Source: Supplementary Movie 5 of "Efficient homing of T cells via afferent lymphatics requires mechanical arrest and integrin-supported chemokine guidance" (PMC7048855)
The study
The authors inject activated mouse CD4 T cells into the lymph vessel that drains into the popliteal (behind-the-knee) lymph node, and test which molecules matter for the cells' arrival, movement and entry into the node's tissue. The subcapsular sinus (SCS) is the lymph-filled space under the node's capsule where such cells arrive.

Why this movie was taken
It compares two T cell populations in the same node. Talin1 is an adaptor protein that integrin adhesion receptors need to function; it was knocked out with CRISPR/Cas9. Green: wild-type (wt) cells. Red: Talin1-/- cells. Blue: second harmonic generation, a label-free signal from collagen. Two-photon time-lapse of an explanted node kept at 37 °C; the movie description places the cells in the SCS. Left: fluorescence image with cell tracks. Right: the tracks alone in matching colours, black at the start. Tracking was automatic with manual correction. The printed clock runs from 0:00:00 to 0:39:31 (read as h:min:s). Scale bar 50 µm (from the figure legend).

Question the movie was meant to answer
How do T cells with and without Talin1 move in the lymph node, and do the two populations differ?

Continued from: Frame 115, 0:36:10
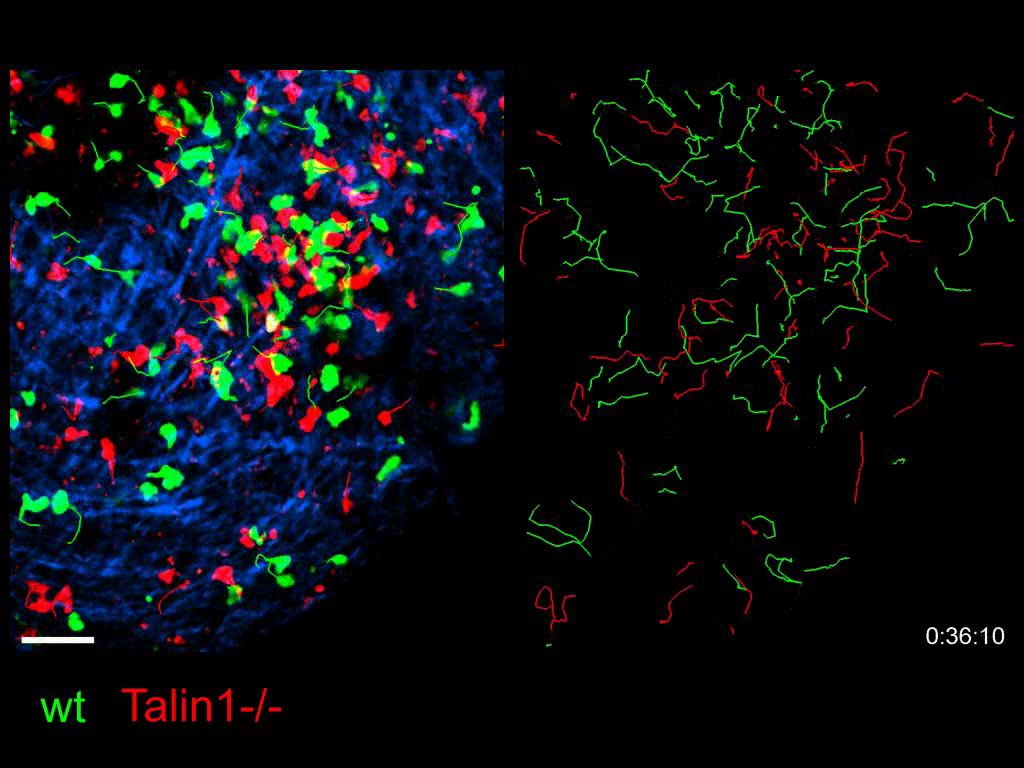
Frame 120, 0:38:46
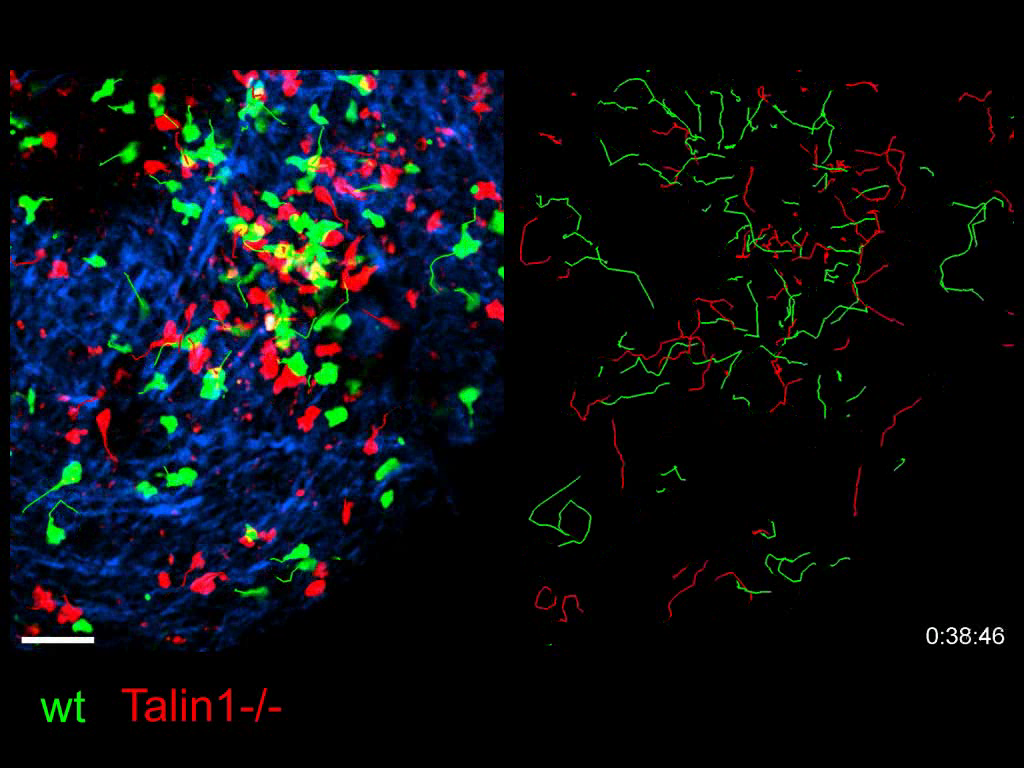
T cells of both genotypes keep running, turning and fading from view. Near the capsule at the field's side border, the two wild-type cells that had just touched briefly form one mass, then pass and part: one heads inward about 30 µm, roughly 12 µm/min, stretched with a narrow rear, while the other turns outward by about 20 µm. Their second release shows that this contact does not hold them, so a shared path is as likely as attraction.

The straight-running Talin1-/- cell stretches out and gains another 20-25 µm, about 9 µm/min, ending against other cells. Counting its pauses, it has travelled some 80 µm in under 13 minutes on nearly one heading, so a knockout cell's direction can outlast repeated stops. The knockout above the collagen bundles continues inward at about 8 µm/min. Its front swells while its rear draws out, probably because the back releases slowly despite the missing talin-integrin link. Another knockout runs about 20 µm outward at 8 µm/min, but the slender outward-heading one has nearly stopped.

Over collagen, a wild-type cell veers outward and dims, probably leaving the imaged depth. The genotypes still overlap by eye; a modest difference would need averaged track measurements.

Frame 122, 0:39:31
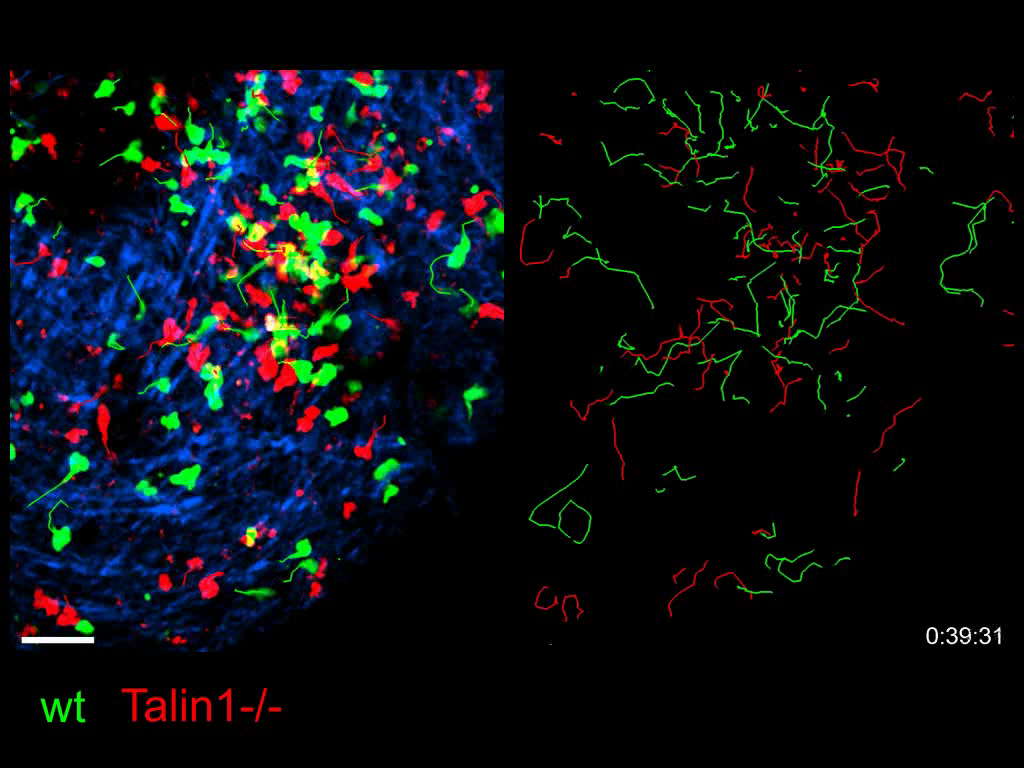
T cells of both genotypes are still running, pausing and reshaping as the movie ends, so loss of Talin1 has not brought that population to a stop. Near the capsule at the field's side border, the inward-running wild-type cell gains about 9 µm, still roughly 12 µm/min, while its former contact advances only slightly. Across the node, a Talin1-/- cell heading outward moves about 7 µm, or 9 µm/min, with a broad front and thin rear.

The knockout above the collagen bundles barely travels, but its tail thickens into a spindle-shaped body; its rear is probably catching up by contraction. The stalled, slender knockout shortens and rounds up, probably losing polarity.

Over these 40 minutes, Talin1-/- cells ran, turned and broke contacts at speeds close to those of wild-type cells: track segments drawn over about two minutes have a median of 4.6 µm/min in knockouts and 5.0 in wild-type cells. This suggests talin-dependent integrin grip is not essential for movement here. A modest cost, of the order of a tenth, cannot be excluded from one node, and entry into the node's tissue was not resolved.

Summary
Activated T cells of both genotypes already lie intermixed beneath the collagen-rich capsule, seen face-on, at 0:00:00. Lymph normally brings such cells into the SCS, where they move by actin-driven protrusion and myosin contraction. Integrins can couple this motor to the surface through Talin1. By 0:02:14 both populations move in differing directions, which argues against drift or flow. For the rest of the movie they alternate short runs with turns and long pauses. The fastest stretches reach about 7-12 µm/min, but most cells of both types move far less over any two minutes. A wild-type cell makes the fastest long run, about 75 µm in six minutes (about 0:11:33-0:17:31), and then slows. A Talin1-/- cell covers about 80 µm on nearly one heading from 0:26:06 to 0:38:46, with pauses. Two stretched Talin1-/- cells hold opposite headings around 0:19:45-0:22:00 and then slow too. Cells meet, slip past each other and part repeatedly, and a dense mixed cluster keeps its place. At 0:39:31 both genotypes are still running. Knockout cells probably gain traction by friction or by pushing against walls and neighbours; talin2 or residual Talin1 could contribute.

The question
T cells with and without Talin1 both move in bursts, change direction and leave contacts, with overlapping speeds and no shared heading: the average movement of each population is no more than slow tissue drift. Track segments drawn over about two minutes have medians of 5.0 µm/min in wild-type and 4.6 in Talin1-/- cells, while following cell bodies gives 1.4 and 1.5 µm/min net. A gap this small, whose sign depends on the method, is not a clear difference, so Talin1-dependent integrin function appears dispensable for movement in this part of the node. In the companion movie of cells lacking four integrin chains, the knockouts also move, but their drawn segments are about a fifth shorter than those of wild-type cells, so a difference of that size would show. By contrast, T cells crawling in inflamed lymphatic capillaries use LFA-1 and ICAM-1 to move faster [PMC8161367]. The movie answers the question partly: it shows that knockout cells migrate, but a modest cost needs averaged tracks from several nodes. Some tracks contain linking errors, and entry into the tissue was not resolved.

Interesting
First, the dense mixed cluster stays put: its densest point shifts by only about 15 µm in 40 minutes although cells join and leave. Drawn track segments are somewhat slower inside it for both genotypes (4.4 against 5.1 µm/min in wild-type, 3.7 against 4.8 in knockout cells). It could mark a local trap, such as a narrow or macrophage-rich part of the sinus, or simple crowding. I am confident it persists, unsure of the cause. Labelling lymphatic endothelium and macrophages, or depleting the macrophages, would test this.

Second, some cells follow hooked or looping paths. The loop near the capsule at 0:39:31 is two wild-type cells that part, curve back, meet and part again, and one turns back just after that contact. Walls or pillars, or the encounter itself, could steer them; curved knockout tracks suggest this does not need Talin1. Confidence is low to moderate; tracking in three dimensions with labelled sinus walls would help.

Third, some Talin1-/- cells draw out thin rears (0:27:58, 0:38:46), and one stretches to 34 µm and then shortens while its front barely moves (0:22:00-0:26:06). Rear release may be slow, though that cell may also be leaving the imaged depth. Wild-type cells also taper, so genotype dependence is uncertain. Blind shape scoring, actin and myosin reporters, and ROCK inhibition would test it.

